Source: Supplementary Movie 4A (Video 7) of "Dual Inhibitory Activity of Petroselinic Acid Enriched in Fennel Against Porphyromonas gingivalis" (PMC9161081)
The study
The authors test an n-hexane extract of fennel seeds (HEF) on the oral bacterium Porphyromonas gingivalis and on its secreted proteases, the gingipains, and look for the active compound.

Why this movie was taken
It belongs to a set in which confluent monolayers of Ca9-22 cells (human oral squamous carcinoma line) receive cell-free supernatant from a 48-h wild-type P. gingivalis culture. Here the supernatant was first incubated with HEF at 160 µg/mL for 10 min at 37°C; companion movies use vehicle or another dose. The final mixture is in Hanks' balanced salt solution with 10% DMSO. Single-panel bright-field time-lapse; no fluorescent marker, so grey levels are only optical contrast. One image per minute for 30 min, 31 frames; printed clock 00:00 to 00:30 (hours:minutes). No scale bar is visible in the frames shown.

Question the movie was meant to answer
How do the shape and arrangement of the cells in the layer behave over 30 min under this treatment, and if they change, when and where?

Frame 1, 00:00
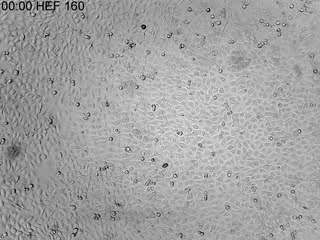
The Ca9-22 cells form an epithelial sheet, held to each other by junctional proteins such as cadherins and to the dish by integrins bound to matrix, with actomyosin pulling against both. In other work, the secreted gingipains of P. gingivalis, cysteine proteases that cut after arginine (Rgp) or lysine (Kgp), degrade integrins, junctional adhesion molecule 1 and many other adhesion proteins [PMC7755767, PMC6932823, PMC7198712], and purified Rgp makes gingival keratinocytes round up and detach within 45 min [PMC7198712]. The experiment asks whether supernatant pre-incubated with HEF still does this. If the extract has blocked the proteases, the sheet should hold; if enough activity remains, gaps should open. The saline and 10% DMSO could also stress the cells, so the vehicle movie matters for any reading.

At 00:00 the layer is largely intact: flattened, polygonal cells meet along thin shared borders through the centre and right. Toward the left, cells look narrower and more sharply outlined, perhaps because they are already less spread, though uneven illumination could exaggerate this. A featureless patch there is where video compression has erased detail, so it cannot be read as a gap. The scattered round cells, single or paired, are probably dividing, dying or loosely attached; since they are present at the start, they form the baseline and cannot yet be credited to treatment.

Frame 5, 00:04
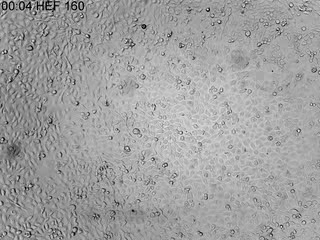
Parts of the sheet are already losing their flat, joined form, within the first few minutes. Cells toward the left and along the upper and lower right margins contract into rounder, more sharply outlined bodies, and many more small round cells now sit among them. The change builds gradually and is clear by about 00:02–00:03. Left of centre, one broad, faint cell draws up into a thick dome with a small round body beside it, and dark seams appear between cells below it, probably retracting edges.

Most of the original round cells stay where they were, so the added ones are probably layer cells rounding in place rather than floaters drifting in. The central cells still tile, but their borders are fainter, through either thinning contacts or a slight focus shift.

Gingipain activity that escaped the extract would fit, and so would shrinkage in hyperosmotic 10% DMSO. In the two companion vehicle movies, cells contract across the whole field by 00:04, and in one of them they have already parted into separate round bodies, so here the same kind of response is slower and still confined to the edges of the field.

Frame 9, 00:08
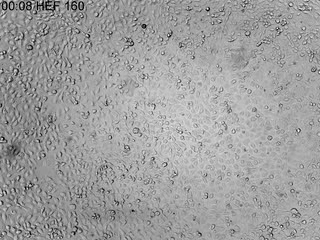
The layer keeps losing its spread form, cell by cell rather than as a retracting sheet. More cells toward the upper right and left of centre now stand out as separate, rounded bodies, and in the centre small rounded profiles are scattered among flat cells that still tile. They appear gradually from 00:04 to 00:08, mostly without moving far. Below and left of centre, a roughly circular group of cells becomes more distinct as its members shorten, and the earlier dome-shaped cell holds its form.

DMSO enters cells quickly, so purely osmotic shrinkage should peak early and then ease. Continued rounding therefore leans toward progressive loss of adhesion, perhaps by residual gingipain activity, although solvent damage to the cytoskeleton could also build up over minutes. In the companion movie with four times more HEF, cells at this time still lie in a continuous sheet, which makes the solvent alone a weaker explanation. Because neighbours are not dragged apart and no broad bare area opens here, many cells probably still keep some attachment to the dish; in the vehicle movies, cells by now are separate or already have bare dish between them.

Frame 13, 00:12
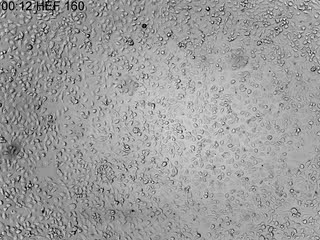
Rounding advances through the centre and begins to thin the contacts on the right, while the left has nearly finished. In the centre, more cells give up their shared outlines and become separate, compact bodies, continuing the scattered rounding already visible at 00:08. On the right, many cells are still broad and faint, with only some compact bodies among them. The video refreshes its detail at 00:12, so part of the sudden clarity there is not biological. The upper right also gains rounded cells. The centre and right therefore lag the left and upper margin, perhaps because their junctions were tighter or the mixture reached them later.

A dark body, out of focus at first, drifts from the upper left down to the lower left margin over these minutes and comes to rest beside cells there at 00:12. It is probably a loose cell or debris in the fluid, and it is a rare exception: most recognisable cells and clusters, including the dome-shaped cell, stay in place, so some attachment to the dish probably persists. In the vehicle movies, cells by this time are already gathering into clumps and strands with bare dish between them.

Rounding still spreading at 12 min makes quick osmotic shrinkage alone less likely, but does not separate residual gingipain activity from slower toxicity.

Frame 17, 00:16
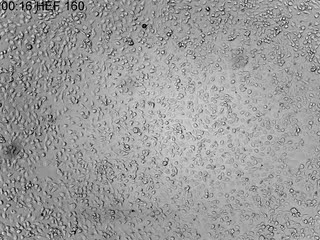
Contraction now moves mainly to the right of the layer, while the left has almost settled. In the centre and right, more cells that were broad and faint at 00:12 become compact bodies with their own outlines; on the right the number of such bodies rises by about a fifth over these four minutes. The left-hand cells, which drew in first, gain hardly any. The overall pace is slower than in the first ten minutes, but the response is still spreading. The circular group at lower left becomes harder to outline, though its members keep their places.

Cells that have lost their shared borders but neither drift nor gather into sheets probably still hold the dish through some remaining adhesions or retraction fibres, which are too fine to resolve here. In one vehicle movie the cells by this time are already pulled into strands and clumps around wide bare areas, so the cells here keep a hold that those have lost. A slow, still-spreading contraction would fit protease activity that the extract has partly blocked, but also a gradual response to the solvent.

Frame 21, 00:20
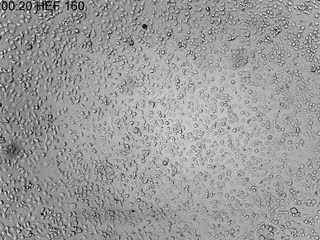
The left of the layer has settled, but cells in the centre and on the right keep contracting slowly. Toward the right, faint, broad cells continue to sharpen into compact bodies from 00:16 to 00:20, and the upper right gains a few more. At the left, and in the clusters left of centre, nearly all cells keep the same neighbours, positions and outlines. The circular group at lower left is still recognisable, so its members have not scattered.

The cells neither respread nor drift away, and no strip of layer peels off. They have therefore not regained their contacts, but they probably still hold the dish through remaining adhesions. Strong ongoing proteolysis would be expected to free and move more cells, as happens in the vehicle movies, where neighbouring cells shift several times farther over the same minutes. Protease activity here is therefore probably low. Cells that have shrunk or stiffened in the DMSO mixture could look equally static, but the vehicle cells moved freely.

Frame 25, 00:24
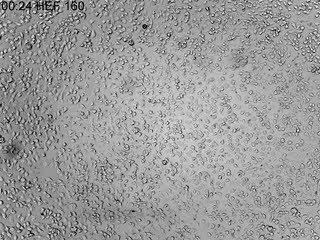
The Ca9-22 cells stay in place while contraction continues slowly on the right; they neither respread nor rebuild shared borders. Toward the upper right and right, cells that were still elongated or faint become shorter and more separate, while the left hardly changes. Just above the centre, one conspicuous round cell loses its distinct outline, and a short row of small bodies lies at its position by 00:24. It may have shifted, broken up or come loose, but its appearance varies from minute to minute and the video refreshes its detail at 00:24, so this is uncertain.

No bare area opens and no group of cells lifts off, so most cells probably still keep some grip on the dish even though many of their contacts with each other have failed. In one vehicle movie at this time, clumps of cells stand between wide bare lanes. The difference fits incomplete gingipain activity here, although the extract could also act on the cells themselves. The lack of recovery shows only that the cells do not readily re-form a sheet in this mixture.

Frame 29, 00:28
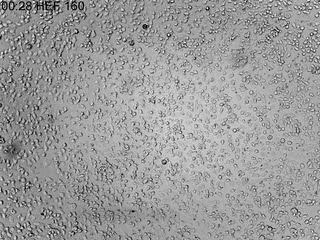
The layer holds its place while the last spread cells in the centre and on the right keep contracting. Most Ca9-22 cells keep their compact shape, place and neighbours. On the right, more bodies with their own outlines stand out than at 00:24, so late-responding cells are still drawing in. Just above the centre, the short row of small bodies changes its outline from minute to minute without a steady trend, so it does not show cells pulling together. Nearby, two faint, broad outlines become more broken, with small separate bodies in their place. These may be late-rounding cells or loose groups coming apart, though contrast there is low. The conspicuous round cell below centre stays put with its small companion.

Near the upper margin, a dark round cell that has sat at the same spot since the start regains its full ring-like outline by 00:27, after looking notched for several minutes. It is an attached or settled cell, not a newcomer.

Cells that contract last without moving fit a slow loss of remaining contacts, through residual gingipain activity or lingering solvent stress. The absence of broad detachment sets this layer apart from the vehicle layers, which by now have gathered into clumps.

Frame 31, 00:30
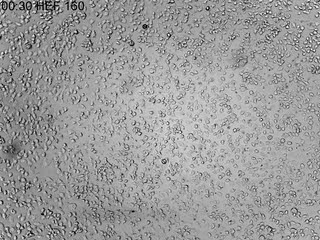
The layer ends the movie still in place: the Ca9-22 cells are compact and mostly separate, with no respreading, broad detachment or new bare area. Nearly all keep their positions from 00:28 to 00:30, and little else changes in these two minutes. The dark round bodies near the upper margin also stay put, so they are settled or attached rather than drifting. The clump just above the centre remains a loose group of small bodies.

Over 30 min, then, rounding came first at the left and upper margin, where it was nearly complete by about 00:08–00:12, then spread through the centre, and continued slowly on the right almost to the end. Cell–cell contacts appear to have failed in many places while enough grip on the dish remained to hold cells where they were. The companion movies bracket this outcome. With vehicle, cells round within minutes, then gather into clumps and strands and leave bare dish; with HEF at 640 µg/mL, cells become more sharply outlined but remain packed in a sheet. A partial, dose-dependent block of gingipain activity fits this series best. Because the cells in the stronger dose stay packed, 10% DMSO alone does not readily explain the separation, although protease activity was not measured here.

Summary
Ca9-22 cells form a sheet by balancing actomyosin tension against junctions between neighbours and integrin attachments to the dish. In other work, P. gingivalis gingipains cut such anchors, and cells then round up and detach [PMC7198712]. Here the layer began largely flat and tiled, with scattered round cells already present at 00:00. Rounding was clear by 00:02–00:03 at the left and along the upper and lower right margins, and the left had nearly finished by 00:08–00:12. The centre rounded mainly between 00:06 and 00:16. The right lagged: it still held many broad, faint cells at 00:12, and compact bodies kept appearing there until about 00:28, so the layer slowed but did not reach a uniform plateau. To 00:30 no cells respread, no broad bare area opened, and cells barely moved. The vehicle layers behaved very differently: cells contracted within minutes, then gathered into clumps and strands around bare dish. With HEF at 640 µg/mL, cells became more sharply outlined but stayed packed in a sheet. The 160 µg/mL layer lies between these, which fits a partial block of gingipain activity.

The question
The movie answers the descriptive question clearly in outline. The sheet did not hold its shape: cells contracted individually and in place, beginning within minutes at the left and margins, spreading through the centre by about 00:16 and continuing slowly on the right almost to the end. The frames at 00:00, 00:08, 00:16 and 00:30 show the sequence. Exact local timing is less certain because the bright centre and video compression hide outlines, and the video refreshes its detail at 00:12 and 00:24. Against the companions, HEF at 160 µg/mL delayed rounding and prevented the clumping and baring of the dish within 30 min, but did not preserve the sheet as well as 640 µg/mL did. The graded outcome argues against 10% DMSO alone as the cause of cell separation. Each HEF dose is shown in a single field, and protease activity is not measured here, so a direct effect of the extract on the cells remains possible; a control with DMSO and extract but no supernatant would test it.

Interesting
Cell–cell borders failed, yet most cells stayed put. Junctions may be more vulnerable than dish adhesions to weak protease activity, or retraction fibres may hold the cells. I am confident of the retention, since vehicle cells moved several times farther, and less so of the mechanism. Staining E-cadherin, integrin and actin at 5, 15 and 30 min, then a gentle wash, would test it.

The centre and right rounded later than the left and upper margin. Mixing, cell density or junction maturity could set the order; the lag is moderately certain because brightness differs too. Repeating with uniform perfusion, a dye tracer and junction labelling would separate these.

Vehicle cells drew together into clumps, but the cells here did not. Those on the right that could be followed from 00:16 to 00:30, about a third of them at the upper right, kept their spacing, so apparent groups there are probably existing neighbours made visible by rounding. Clumping may require cells to lose the dish while keeping some hold on each other, a step this layer did not reach. Tracking labelled nuclei, with and without a myosin inhibitor, and adding gingipain-deficient supernatant would test this.

